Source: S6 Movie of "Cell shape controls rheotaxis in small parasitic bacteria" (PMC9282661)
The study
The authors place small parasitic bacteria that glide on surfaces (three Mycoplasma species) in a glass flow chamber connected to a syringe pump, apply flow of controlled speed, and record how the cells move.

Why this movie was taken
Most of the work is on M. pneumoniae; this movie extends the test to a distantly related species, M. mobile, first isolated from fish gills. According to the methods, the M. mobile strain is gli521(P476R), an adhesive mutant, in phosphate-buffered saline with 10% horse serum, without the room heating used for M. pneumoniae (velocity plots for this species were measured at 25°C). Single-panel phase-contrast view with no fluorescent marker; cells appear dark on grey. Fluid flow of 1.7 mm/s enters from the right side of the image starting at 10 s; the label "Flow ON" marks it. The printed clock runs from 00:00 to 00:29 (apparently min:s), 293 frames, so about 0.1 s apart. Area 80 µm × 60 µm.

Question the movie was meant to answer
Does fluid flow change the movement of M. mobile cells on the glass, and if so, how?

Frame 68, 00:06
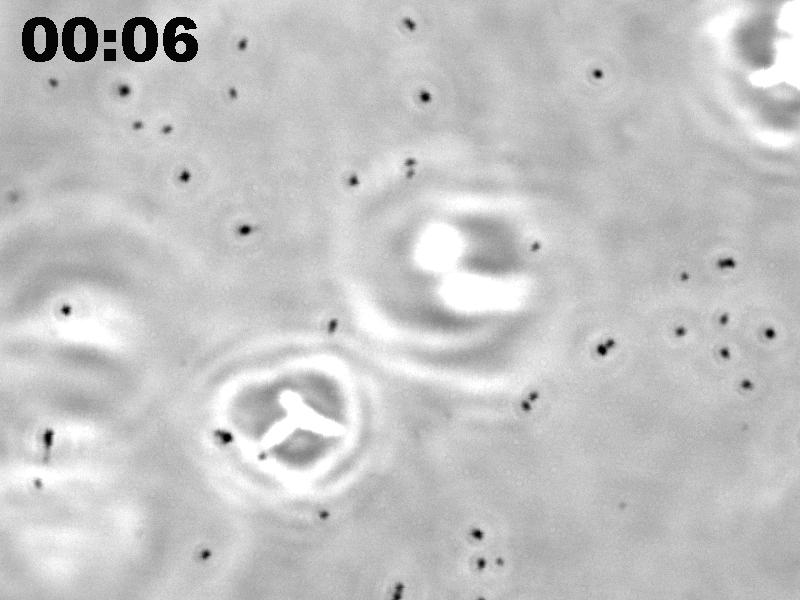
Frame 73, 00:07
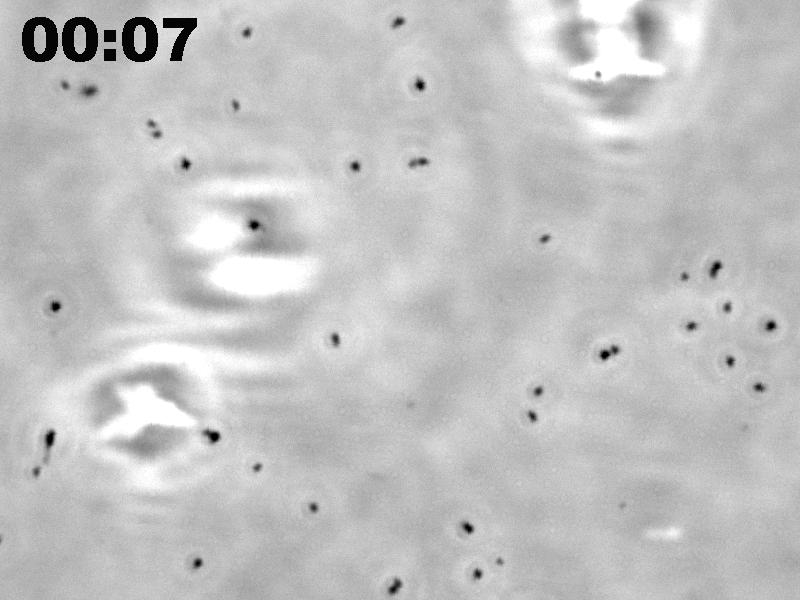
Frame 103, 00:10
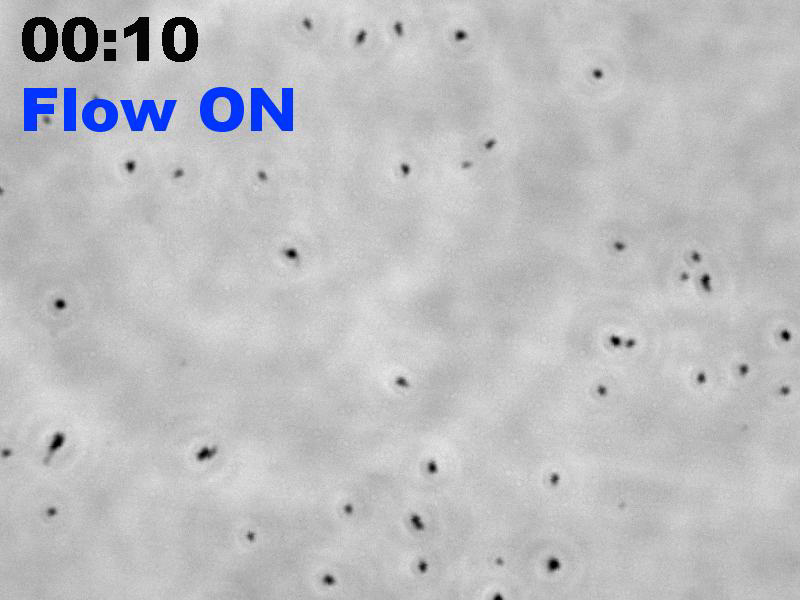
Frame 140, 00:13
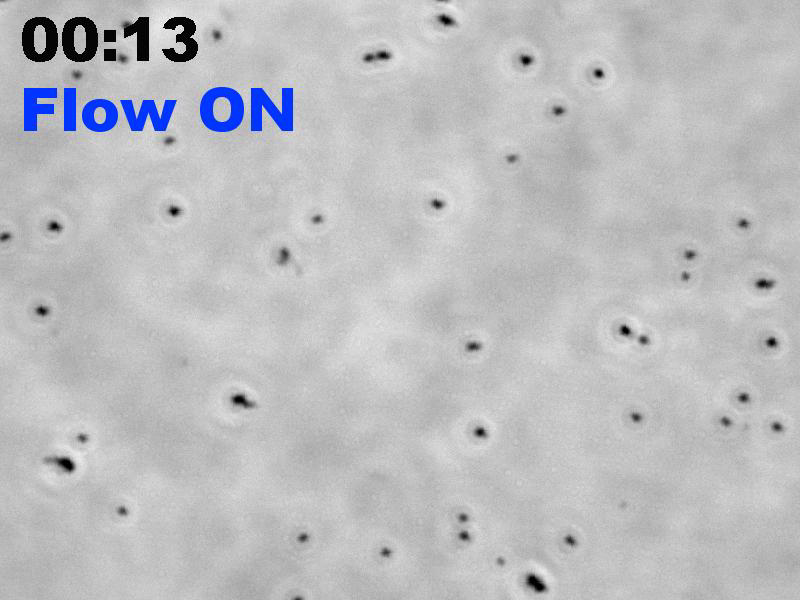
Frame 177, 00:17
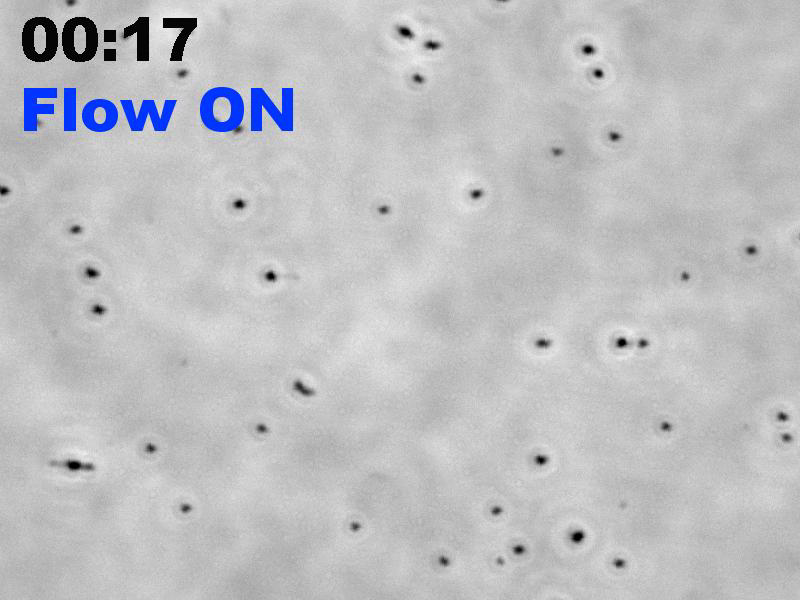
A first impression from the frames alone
A gliding cell is arrested at flow onset and a thin upstream thread becomes visible afterwards. The notes treat this as an anchored body, but it can be followed back as a free glider that travelled well over 10 µm before flow. It stopped within about the first second of flow while most cells turned and kept climbing. A fine tail, not obvious beforehand, then showed on its upstream side, and the body later swung to lie directly downstream of it. Mycoplasmas lack a cell wall, so drag could draw a membrane tube from a stuck patch; this is a guess. The alternatives are a pre-existing tail that snagged, or a cell-cell bridge. Flow-drawn tethers would be a second way to resist flow, distinct from upstream gliding.

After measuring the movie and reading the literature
Stalled gliding bacterium's front end stretches in flow
In one gliding fish-gill bacterium that stopped at about the time flow began, the thin projection already present at its front stayed pinned near its tip and became about half as long again; whether the flow caused this was not tested.

What could not be tested comes first. There is one clear cell, one M. mobile movie, no flow-off step and no membrane label, so the cause of the stretch is inferred. A base-rate test added at the end did not show that flow caused the arrest: about 0.5 stopping event was expected in the onset window and two objects stopped or slowed, and 1 of 19 moving cells followed through onset arrested.

Gliding mycoplasmas travel with a membrane protrusion in front. The first reader saw a cell arrested at flow onset and a thread appearing upstream of it. The thread is not new. The body is a glider that covers about 12 µm net before flow, and a thin tail, visible from frame 5, leads it within 45° of its heading in every frame tested. It is most simply the cell's own front, unusually long. A small linked daughter is not excluded.

The cell does stop: speed falls from 1.61 to 0.31 µm/s, with the body still about 0.3 s and the tip about 0.8 s after the label. The projection then lengthens. Its median length is about 18 px before flow and 25.5-27.5 px in frames 132-138. This early gain of 33-42% holds at three edge thresholds, in frames of matched focus, and exceeds the 1.75 px that blurring adds. Further growth to about 30 px is less secure, because the strictest threshold gives only 21.75 px. The tip is fixed to about 1 px in frames 109-133 while the body retreats.

Drag is a likely driver, but several measurements speak against a simple form of it. The body sat about 54° off the flow axis for 3.5 s and moved back along its tail before swinging into line, so a second contact or an active pull took part. A brief extension to 23.5 px before flow shows that imposed flow is not required. A linked pair ended pinned by its upstream member, but its link was nearly as long before flow.

All five main figures were viewed. Fig 5C has no stationary M. mobile class, and Fig 4F covers rotation about a pinned front in M. pneumoniae, not lengthening. Nearest opened work is PMC4937208, where bound M. mobile elongated under a bead pull. What remains new is one example, in flow, in a cell that had been gliding. A paper on detergent-elongated M. mobile could not be read.

Verdict: a measured single case of a known kind of stretch. A second way of resisting flow is not shown.

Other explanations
Likelihoods 1 and 2 are alternatives to each other; 3-5 are partly independent.
(1) New membrane tube from a stuck patch: tail present from frame 5 argues against it; whether the added length is a tube is unresolved; 0.08.
(2) Bridge to a small daughter or neighbour: a linked pair in the same field has a dark link before flow and ends pinned upstream; the central tail shows no clear second body; 0.2.
(3) Focus or halo artefact for the early lengthening: matched frames, blur and threshold tests argue against it; 0.05. For the extra late lengthening: threshold dependent; 0.25.
(4) Arrest unrelated to flow: about 0.5 onset event expected by chance, and the cell was already slower than most neighbours (1.61 against a field median near 2.3 µm/s); not excluded; 0.35.
(5) Active pull by the gripping head while the body is snagged: fits the off-axis posture in frames 104-138, untested; 0.3 as a contributor.

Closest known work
PMC4937208 (opened) is nearest: M. mobile bound to serum-coated glass and pulled with a trapped bead was elongated and seen to stretch before detaching. Same: bound cell lengthens under tension. Differs: bead pull, starved non-gliding cells, mean displacements near 0.1-0.2 µm, no flow. Left as new: a gliding cell whose leading projection lengthens by about 0.7 µm in flow, in one example.
PMC9282661 (source, opened): pinned front with rotating body in M. pneumoniae, no stretch.
PMC6068192 (passages opened): membrane tether as pivot in rotating ghosts; no flow stretch. It also cites Nakane & Miyata 2012 for pivoting elongated M. mobile.
PMC3256606, Nakane & Miyata 2012, detergent-elongated M. mobile (tried, not in the open collection): unread and could lower novelty.
PMC10032539 and PMC8230032 (search openings only): flow-extended tethers in Trypanosoma cruzi and neutrophils.

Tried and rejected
New thread: rejected. Defocus as sole cause of early lengthening: rejected. Flow-specific arrest by base rate: not supported. Earlier figure of 50-65% lengthening: narrowed to the 33-42% early gain that holds at all thresholds. Fixed-threshold lengths: discarded after flow. Whole-field tail survey: mostly edges and neighbours, no frequency claimed. Bottom-left cluster: tailed, but bodies overlap. Linked pair: not a clean repeat. S1, S2, S8: no growing thread by eye, weak test. Flow-off, speed series and membrane label: cannot be run. PMC3256606: unreadable here.

